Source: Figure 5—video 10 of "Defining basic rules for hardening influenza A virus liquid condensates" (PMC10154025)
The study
The authors change temperature, the concentration of components, or the interactions between components in cells infected with influenza A virus, and test how the cytosolic viral inclusions respond. Inclusions contain viral ribonucleoproteins (vRNPs) and the host protein Rab11a.

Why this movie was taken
It is the Rab11a-overexpression condition of a fluorescence loss after photoactivation experiment; companion movies show cells with GFP alone. Human A549 lung cells overexpressing GFP-Rab11a were infected with PR8 virus, made to express paCherry-NP, and given DMSO (vehicle). Only the paCherry-NP channel (red) is shown; GFP-Rab11a and the merge are separate movies. NP is the viral nucleoprotein, a proxy for vRNPs; paCherry is a photoactivatable tag switched on by 405 nm light, which was applied to a chosen region of interest. The region is not marked, and the moment of activation is not stated. Live imaging 12–16 h after infection, 1 s per frame for about 2 min; printed clock 00:00:00 to 00:01:58. Scale bar 10 µm.

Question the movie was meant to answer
How does the red signal in the photoactivated region, and elsewhere in the cell, behave over time when Rab11a is overexpressed?

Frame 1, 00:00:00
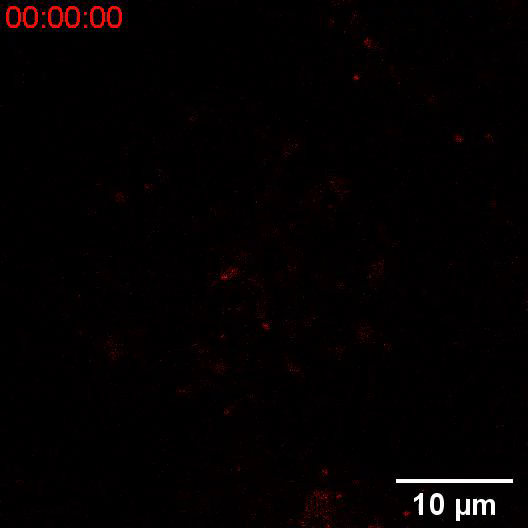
In an infected lung cell at 12–16 h, new influenza genome segments, each an RNA coated in NP and carrying the viral polymerase, have left the nucleus and bound Rab11a on recycling-endosome membranes. From other work, these vRNP–Rab11a complexes gather near ER exit sites into liquid-like inclusions that fuse, divide and exchange material (PMC6456594), and are thought to be where the eight segments meet before packaging. Here the cell carries extra Rab11a, so vRNPs should have more membrane-bound partners. Photoactivating paCherry-NP in one region makes a traceable pool: its loss from that region, and any gain elsewhere, reports how readily NP leaves its inclusions and travels. Bleaching would also dim the pool, but would not brighten distant sites.

At present almost all the NP tag is dark, with no freshly activated patch, so this is probably the state before the 405 nm pulse. The companion GFP-Rab11a movie of the same cell shows about a dozen Rab11a bodies, and many of the faint diffuse patches here lie on them, so these are probably inclusions seen through a little spontaneous activation or GFP bleed-through. A few brighter compact spots match Rab11a less well and may be autofluorescent vesicles. The spots beyond the cell's upper edge and the cluster by the scale bar lie outside this cell. Dark areas do not mean NP is absent.

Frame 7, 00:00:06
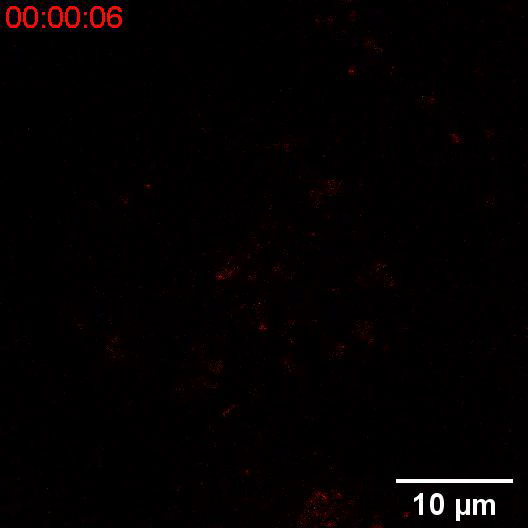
The cell is still at its dim baseline: no region has gained a bright patch of activated paCherry-NP, so nothing yet shows NP leaving or entering an inclusion. The faint patches over Rab11a bodies and the brighter spots in the cell's middle hold their places over six seconds, and their grain-to-grain changes look like photon noise at this low signal. The larger diffuse cluster near the scale bar is also steady, but it belongs to a neighbouring cell.

A few compact spots do shift. One creeps about 0.7 µm, roughly 0.1 µm/s, while another nearby wavers back and forth. They lie beyond this cell's upper border as drawn by GFP-Rab11a in the companion movie, so they may be material in an unlabelled neighbour or debris, and their motion says nothing about vRNP transport in the infected cell we are following.

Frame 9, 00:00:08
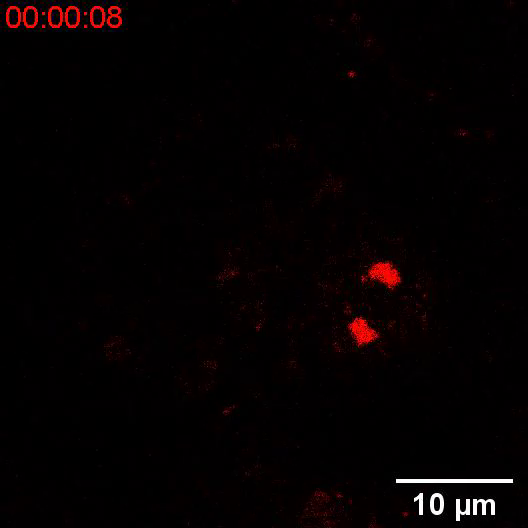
The cell's pool of NP has now been partly switched on: between 6 and 8 s the 405 nm pulse evidently converted dark paCherry-NP in two bodies, each about 2.5 µm across and some 5 µm apart. Both lit up where faint, diffuse clusters already sat, so the light revealed NP that was already there; no inclusion formed or grew in two seconds. In the companion channel both are Rab11a bodies, and their GFP dims by about a quarter at the same moment while other bodies keep theirs, which marks the illuminated region and confirms them as vRNP–Rab11a inclusions.

NP is strongly concentrated in these bodies. The cytoplasm within about 3 µm of them also lights up, but only to about 3% of their density, as a faint haze with weak specks that fades by 4–6 µm. It is probably dilute or carrier-bound NP caught by the pulse. The bodies' irregular outlines probably reflect clustered Rab11a membranes, though touching inclusions would look similar. Distant inclusions have not brightened. About a fifth of the pixels in the two bodies are saturated, so early losses will be somewhat underestimated.

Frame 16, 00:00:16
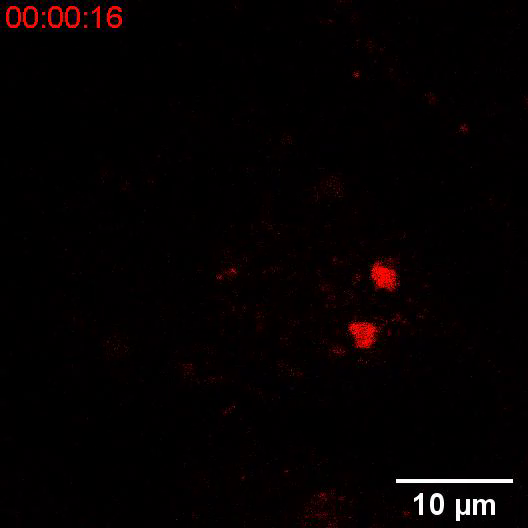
The two activated inclusions hold on to nearly all their NP for the first eight seconds: their summed signal stays within a few per cent of its starting value, though saturation hides small losses, and they remain well bounded about 5 µm apart. The faint haze around them neither spreads nor grows. If most of this NP were freely diffusing, it should have dispersed across several micrometres within seconds, so it is probably bound in vRNP–Rab11a complexes.

The inclusions are deformable, however. The upper one goes from bean-shaped to more compact, while the lower one changes from a wedge to nearly round by 14 s, then to a flat-topped triangle. That reversal argues against simple rounding by surface tension. Clustered Rab11a membranes shifting or being tugged by the cytoskeleton is likelier, though rotation through the focal plane could contribute.

A faint body about 3 µm from the lower inclusion marks a separate Rab11a inclusion. It already looks brighter than before the pulse, but the surrounding haze accounts for much of that, so import of NP cannot yet be claimed. More distant inclusions show no sustained gain.

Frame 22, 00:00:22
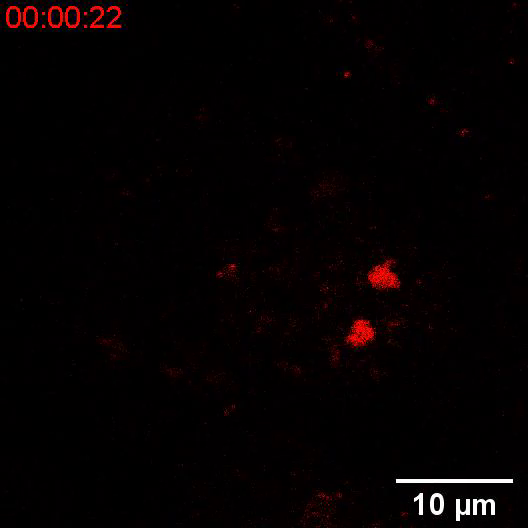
The two activated inclusions keep about 95% of their NP signal 14 s after the pulse while continuing to remodel. Their interiors look slightly grainier, a small first decline that bleaching could explain.

The upper inclusion carries a dimmer fringe on one side that comes and goes, and by 22 s it forms a short knob joined to the main body. This could be an adjoining vRNP–Rab11a cluster being pulled out or docking; no separation or completed fusion is visible. The lower inclusion passes from a triangle through a taller block to a tilted, lobed shape, so it still does not settle into a sphere.

The dim neighbouring inclusion, about 3 µm from the lower one, persists throughout and is elongated by 22 s. It stays separate but is now gaining NP: its density is about three times that before the pulse, more than the surrounding haze can supply, while its Rab11a signal is not rising in the companion channel. It is probably taking up activated NP, either released by the lower inclusion or from the dilute pool lit around it. More distant clusters show no clear gain.

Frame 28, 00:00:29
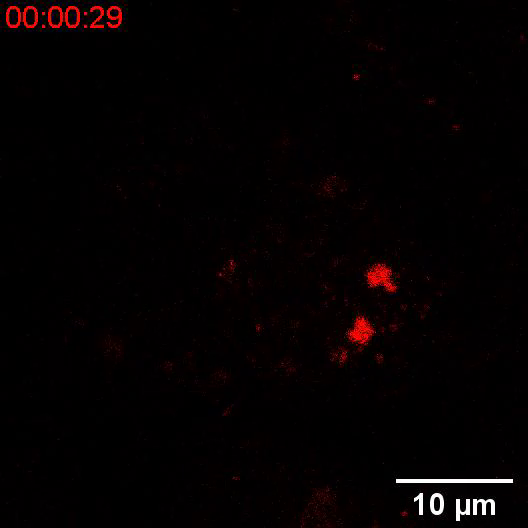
The two activated inclusions have lost a little signal, keeping roughly 80–85% about 21 s after the pulse, while their edges keep being remodelled. Bleaching probably accounts for much of this. The upper inclusion draws in or rotates away its first knob by 24 s, then forms a lobe on the opposite side that narrows at its base by 29 s. The companion channel shows Rab11a in the lobe, so this is membrane-bearing inclusion material being pulled out or an adjoining cluster shifting; it remains attached, so no fission has occurred.

The lower inclusion becomes oval by 27 s, then lobed again. At 25 s a faint haze lies between it and its dim neighbour, which is separate again by 27 s and looks more compact, then double. Meanwhile the neighbour's NP density keeps climbing, to three or four times its level before the pulse, while its Rab11a does not rise. Brief contact passing some NP across is therefore plausible, although release into the cytosol and recapture would give the same gain.

More distant inclusions have at most a marginal gain, so uptake is so far detectable only next to the activated pair.

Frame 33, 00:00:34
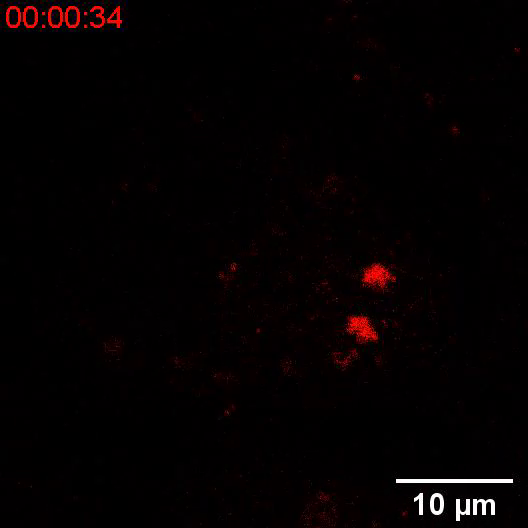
About 26 s after the pulse, the upper inclusion has kept its lobe rather than splitting it off. The narrow-based lobe broadens into the main body by 30 s, becomes a blunt taper by 32 s, and leaves only a small point at 34 s. Retraction of a still-connected vRNP–Rab11a cluster would explain this, as would cohesion within a liquid-like body, although rotation could hide the lobe.

The lower inclusion changes from upright to slanted by 32 s, then roughly holds that shape to 34 s. This slower phase still does not produce a sphere, which fits linked membranes better than a simple droplet. Its dim neighbour goes from a doublet to a curved, V-shaped chain, probably several small clusters tethered together. One arm reaches toward the lower inclusion across a remaining dark gap. The chain's NP density is now about five times that before the pulse, with no matching rise in Rab11a, so NP has moved into it even though no stable bridge is visible.

Both activated inclusions keep roughly 80–90% of their signal, with little further loss in this interval. Distant inclusions are only marginally above their starting level.

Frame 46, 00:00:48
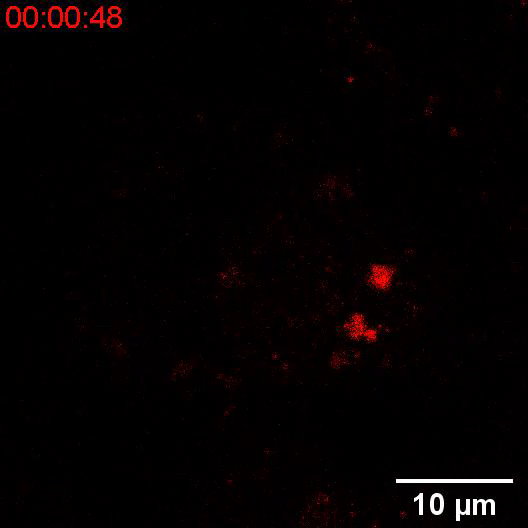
About 40 s after the pulse, the lower inclusion is being drawn into distinct parts. It stays a slanted, fairly continuous body through 45 s, then by 48 s it has three lobes, one a compact knob about 1 µm across joined by a narrow neck. The knob is at least as bright as the main body and carries Rab11a in the companion channel, so it is a dense vRNP–Rab11a cluster rather than NP leaking out. Pulling on linked membranes could produce this, and it may precede fission, but the knob is still attached, and the upper inclusion's earlier lobe was not shed.

The upper inclusion rounds up by 38 s, is notched by 43 s, and is squarer and narrower by 48 s, about 2 µm across. Both inclusions are now smaller and grainier, with about 70% of their starting signal. A cluster in the neighbouring cell that was not activated also fades, to about 80%, so bleaching probably explains much of the loss but perhaps not all.

The dim neighbour compacts, stretches and separates into two spots, and it holds its four- to fivefold higher NP density despite bleaching. An inclusion about 9 µm from the upper one is roughly a fifth brighter than before the pulse, a first hint of longer-range transfer.

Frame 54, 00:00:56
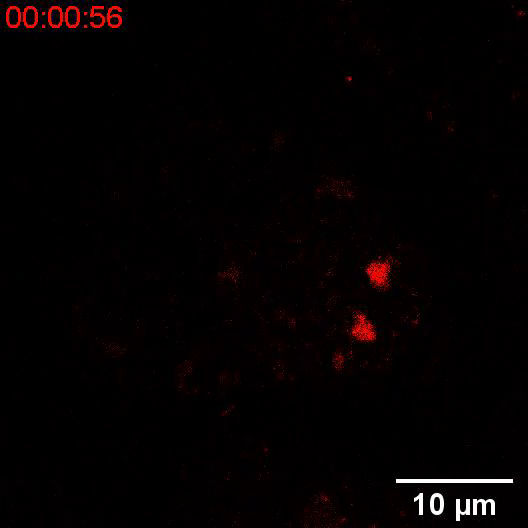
About 48 s after the pulse, the lower inclusion has not divided: the knob that looked ready to split off at 48 s is broadly rejoined by 51 s, and the body is a compact triangle by 53 s. A notch outlines the lobes again at 55 s before they close up into a tapered body at 56 s. Repeated separation and closing suggests tethered vRNP–Rab11a clusters that shift without fully blending, although tilting through the focal plane could also open and close the notch.

The upper inclusion extends short points at 51 s and a faint, thin projection at 53 s, which is largely gone by 55 s. This may be a briefly pulled membrane or a passing small cluster; no piece is seen leaving.

Both interiors look brighter than at 48 s because the bodies have compacted: their summed signal is nearly unchanged at just under 70% of the start, so there is a pause rather than a recovery. The dim neighbour gathers into one compact spot, but compaction alone does not explain its look, since it still holds four to five times its NP density before the pulse at similar Rab11a density. The inclusion about 9 µm away continues to gain NP.

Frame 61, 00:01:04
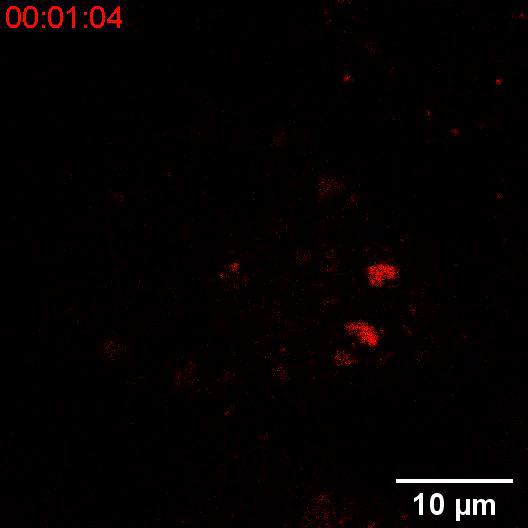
The two activated inclusions keep about two thirds of their starting signal 56 s after the pulse, and both are being drawn from compact into bent shapes. The lower one indents on one side by 59 s, straightens into a slanted bar by 61 s, then curves into an arc about 3 µm long by 64 s. The upper one narrows, squares up and then extends a side lobe from 63 s, ending L-shaped. Neither divides. Rab11a takes the same concave outlines in the companion channel, which fits vRNP–Rab11a clusters linked along pulled membranes, although tilting could contribute. Their grainier look at 64 s reflects spreading on top of a slow loss, part of it bleaching.

The dim neighbour loosens, nearly reaches the lower inclusion at 59 s, breaks into spots and regathers. It holds about five times its NP density before the pulse, so it is a receiver of activated NP, although no single contact can be shown to deliver it.

Transfer now reaches farther. An inclusion about 9 µm from the upper activated one is about 60% denser in NP than before the pulse, while one about 21 µm away, across the nucleus, gains little. This distance dependence points to spread of NP rather than a general rise in signal.

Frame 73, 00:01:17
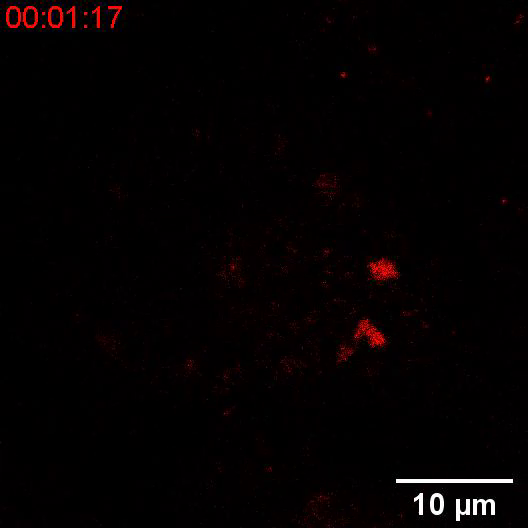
About 69 s after the pulse, the lower inclusion is stretching an arm toward the dim neighbour that has already gained NP. Its arc closes into a compact bar by 68 s, pushes out a small end knob at 71 s, separates into two notched lobes by 74 s, and becomes an inverted V by 77 s. The neighbour lengthens in line with the nearer arm until only a narrow, weakly speckled gap remains. A shared membrane or microtubule track could align them, though chance rearrangement is possible. The neighbour stays at about five times its NP density before the pulse, without a visible jump as the arm nears, so this approach is not clearly what loads it.

The upper inclusion draws in its side lobe by 66 s and then stays a compact block about 2–2.5 µm across, so again nothing is shed. Both inclusions are grainy, with a little over 60% of their starting signal; the cluster in the neighbouring cell is at about 75% from bleaching, so the true loss is smaller.

The inclusion about 9 µm from the upper one now holds nearly twice its NP density before the pulse, and one about 7 µm from the lower one about 1.7 times. Their Rab11a stays steady, so NP is spreading to inclusions that were never activated.

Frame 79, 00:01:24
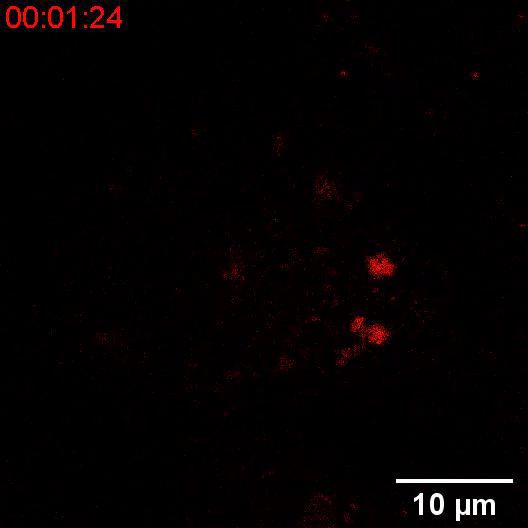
About 76 s after the pulse, the lower inclusion is close to dividing, though a complete split is not established. Its inverted V loses the arm toward the neighbour by 79 s, becomes two lobes joined by a thin neck at 81 s, broadens back into a bent body at 82 s, then narrows again by 84 s into a round lobe about 2 µm across and a smaller one near 1 µm. Both lobes keep strong NP signal, and both carry Rab11a in the companion channel, so tethered vRNP–Rab11a clusters are probably being pulled apart, rather than NP dispersing.

The dim neighbour pulls back, stretches and swings toward the inclusion again. Faint streaks bridge the gap at 84 s, perhaps a brief contact or rapid movement during scanning, but their fine striping could be an image artefact. The neighbour shows no jump in signal with this approach, although it still holds four to five times the NP density it had before the pulse.

The upper inclusion puts out short projections by 82 s and retracts them. The inclusions about 7 and 9 µm away keep their raised NP, close to twice the starting density, while the one across the nucleus remains at its baseline. Activated NP is therefore spreading, but unevenly and mostly nearby.

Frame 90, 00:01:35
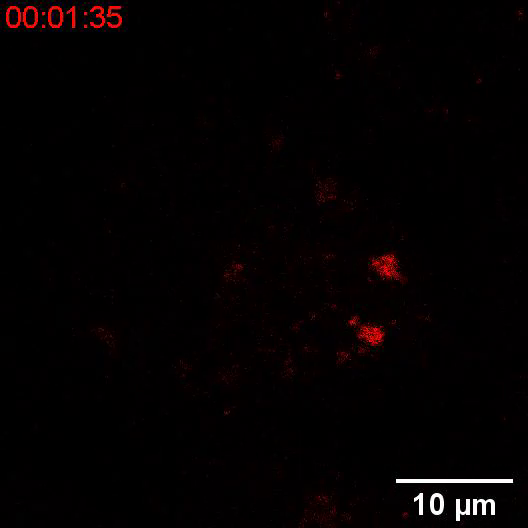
The lower inclusion comes closer to shedding a piece than at any time so far, about 87 s after the pulse. Its two lobes rejoin broadly at 85 s, the smaller is on a thin neck by 87 s and a curved stalk at 90 s, and by 93–95 s only a small spot, roughly 0.7 µm across, sits beyond a narrow, weakly speckled gap. The spot is smaller than the lobe at 84 s, while the main body is a compact oval about 2–2.5 µm long. Some of the lobe's vRNP–Rab11a material has therefore probably been drawn back, leaving a remnant, itself Rab11a-positive, that is detached or held by a tether too thin to resolve; focus could exaggerate the gap.

The streaks toward the dim neighbour vanish by 85 s, so they mark no lasting bridge. The neighbour itself is dividing: the companion channel shows it pinch into two Rab11a bodies by 90 s and again by 95 s, and the smaller is the faint patch now beside the lower inclusion. Both parts hold NP well above the level before the pulse. The upper inclusion squares up, then extends a dim, attached tail. The two activated bodies keep a little over half their starting signal, and the inclusions about 7 and 9 µm away stay enriched.

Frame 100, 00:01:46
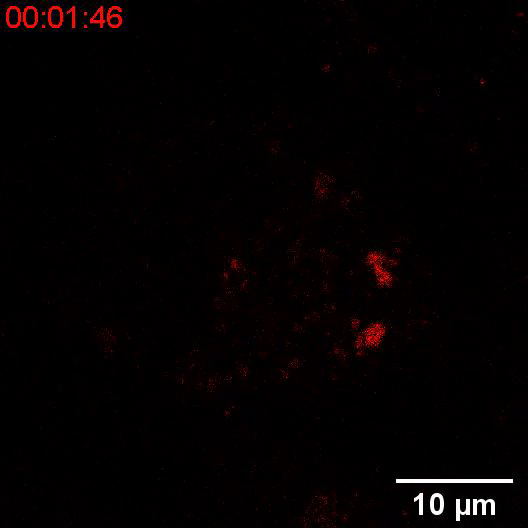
The lower inclusion takes its small outlying spot back within two seconds: the spot merges into a broad shoulder by 97 s, forms a tapered side arm by 100 s, and is nearly separate again at 106 s, about 98 s after the pulse. So rapid a return favours a vRNP–Rab11a cluster held by a fine tether over the completed detachment I left open at 95 s, though re-fusion of a freed piece is possible. On another side, the small Rab11a body that split from the dim neighbour moves up to the inclusion, touches it at 105 s and abuts it as a dimmer lobe at 106 s. The companion channel shows the same approach, so this is a docking, perhaps the start of fusion, between a non-activated and an activated inclusion.

The upper inclusion stays blocky, then triangular through 103 s, and within three seconds is drawn into two Rab11a-positive lobes joined by a narrow waist, about 3 µm overall. Such speed suggests membrane pulling, but no split has occurred. Both activated inclusions are down to about half their starting signal; bleaching alone would probably leave about 70%.

The inclusion about 9 µm away keeps about twice its NP density before the pulse, and the one across the nucleus stays at baseline.

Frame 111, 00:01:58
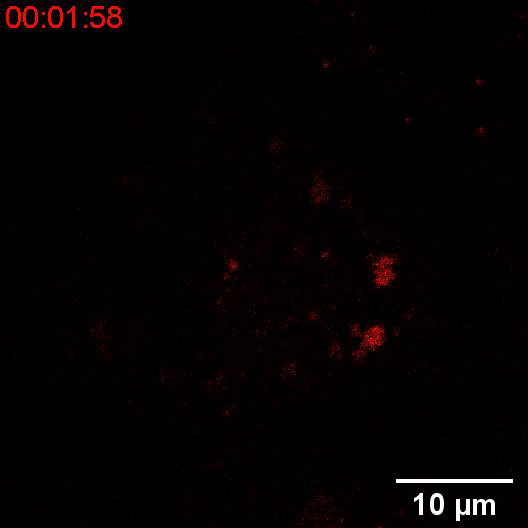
The two activated inclusions end the movie, about 110 s after the pulse, with roughly half their starting NP signal and their shapes still changing. The upper inclusion does not divide: its waist fills in by 110 s, it forks at 111 s, and it ends as an upright block about 2 × 2.5 µm that still shows a waist in Rab11a, again consistent with tethered clusters pulled out and drawn back.

The lower inclusion stays a compact oval with dim, Rab11a-positive satellites around one side. The piece of the dim neighbour that docked at 106 s becomes its tapered end by 108 s, then by 118 s is pinched into a satellite that touches or nearly touches it, so docking did not become lasting fusion. A second satellite is the inclusion's own outlying spot, and a third is the rest of the neighbour. All are brighter in NP than the neighbour was before the pulse.

The inclusion about 9 µm away has about doubled its NP density, one about 14 µm away has gained about half, and one about 21 µm away has gained none. The cell thus combines strong local retention with slow, distance-dependent transfer to other Rab11a inclusions. A non-activated cluster in the next cell has fallen to about 70%, so bleaching may explain over half of the activated pair's loss. This movie alone cannot say whether extra Rab11a causes the retention.

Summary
In infected lung cells, NP-coated viral genomes (vRNPs) bind Rab11a membranes and, from other work, collect into liquid-like inclusions near ER exit sites (PMC6456594). Until 6 s nearly all paCherry-NP was dark. Between 6 and 8 s the 405 nm pulse evidently lit two bodies, each about 2.5 µm across and 5 µm apart, where faint clusters already sat; the companion channel shows both are Rab11a inclusions. Most lit NP stayed concentrated there, with only a faint haze (about 3% of their density) within 3 µm that did not spread, so most is probably bound. Meanwhile other inclusions slowly gained NP, most strongly the nearest one.

The inclusions kept remodelling without becoming lasting spheres. The lower one grew a knob at 48 s, bent by 64 s, was nearly divided at 84 s, left a small outlying spot at 95 s and regained it by 97 s. The dim neighbour divided from about 90 s, and one piece docked on the lower inclusion at 105–108 s. The upper one formed two lobes at 106 s and closed its waist by 110 s. Tethered vRNP–Rab11a clusters pulled by the cytoskeleton would explain this.

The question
The activated bodies fall to about 70% of their starting signal by 48 s and about half by 118 s. A non-activated cluster in the neighbouring cell falls to about 70%, so if bleaching is similar the true loss is about 30%. Saturation, a fifth of pixels at first and almost none after 60 s, means the early loss is slightly underestimated.

Elsewhere NP rises with proximity. The neighbour 3 µm from the lower inclusion reaches about five times its starting NP density by 34 s, inclusions about 7 and 9 µm away reach roughly 1.7 and 2 times, one about 14 µm away gains about half late on, and one about 21 µm away, across the nucleus, gains none. Rab11a in them does not rise to match, so focus or compaction is not enough to explain it. Some of the gain may come from the dilute lit pool rather than the two inclusions. In one GFP-only cell the activated region loses about 70% of its added signal over the same time, which would fit stronger retention here, but that region held mostly small, scattered NP, so several cells are needed to judge the effect of Rab11a.

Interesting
1. The inclusions extend and retract lobes within seconds (48–56, 84–97, 106–110 s), and Rab11a follows the same shapes. They may be linked membrane clusters under pulling rather than simple droplets. Microtubules are the likelier source than actin, since nocodazole but not latrunculin A reduced inclusion fusion and fission (PMC6456594). Moderately sure, since rotation through focus could mimic some of this. Fast 3D imaging with and without nocodazole would test it.

2. Both activated inclusions stay within about 1 µm of their starting places and 5–6 µm apart while changing shape. They may be anchored, perhaps to ER, with which inclusions interact to fuse, divide and slide (PMC10695400). The limited movement is clear, but anchoring is a guess, because large bodies also move slowly in crowded cytoplasm. Tracking them alongside ER exit-site and microtubule markers would test it.

3. The neighbour loads with NP mainly in the first 25 s or so after the pulse, then levels off, although it approaches the lower inclusion several times later (59, 77, 84 s) without a jump. NP may pass mostly through the cytosol or small carriers rather than by contact. Low confidence, since brief contact at 25 s is possible and bleaching masks later gains. Activating one isolated inclusion and tracking NP and Rab11a in its neighbours would test it.

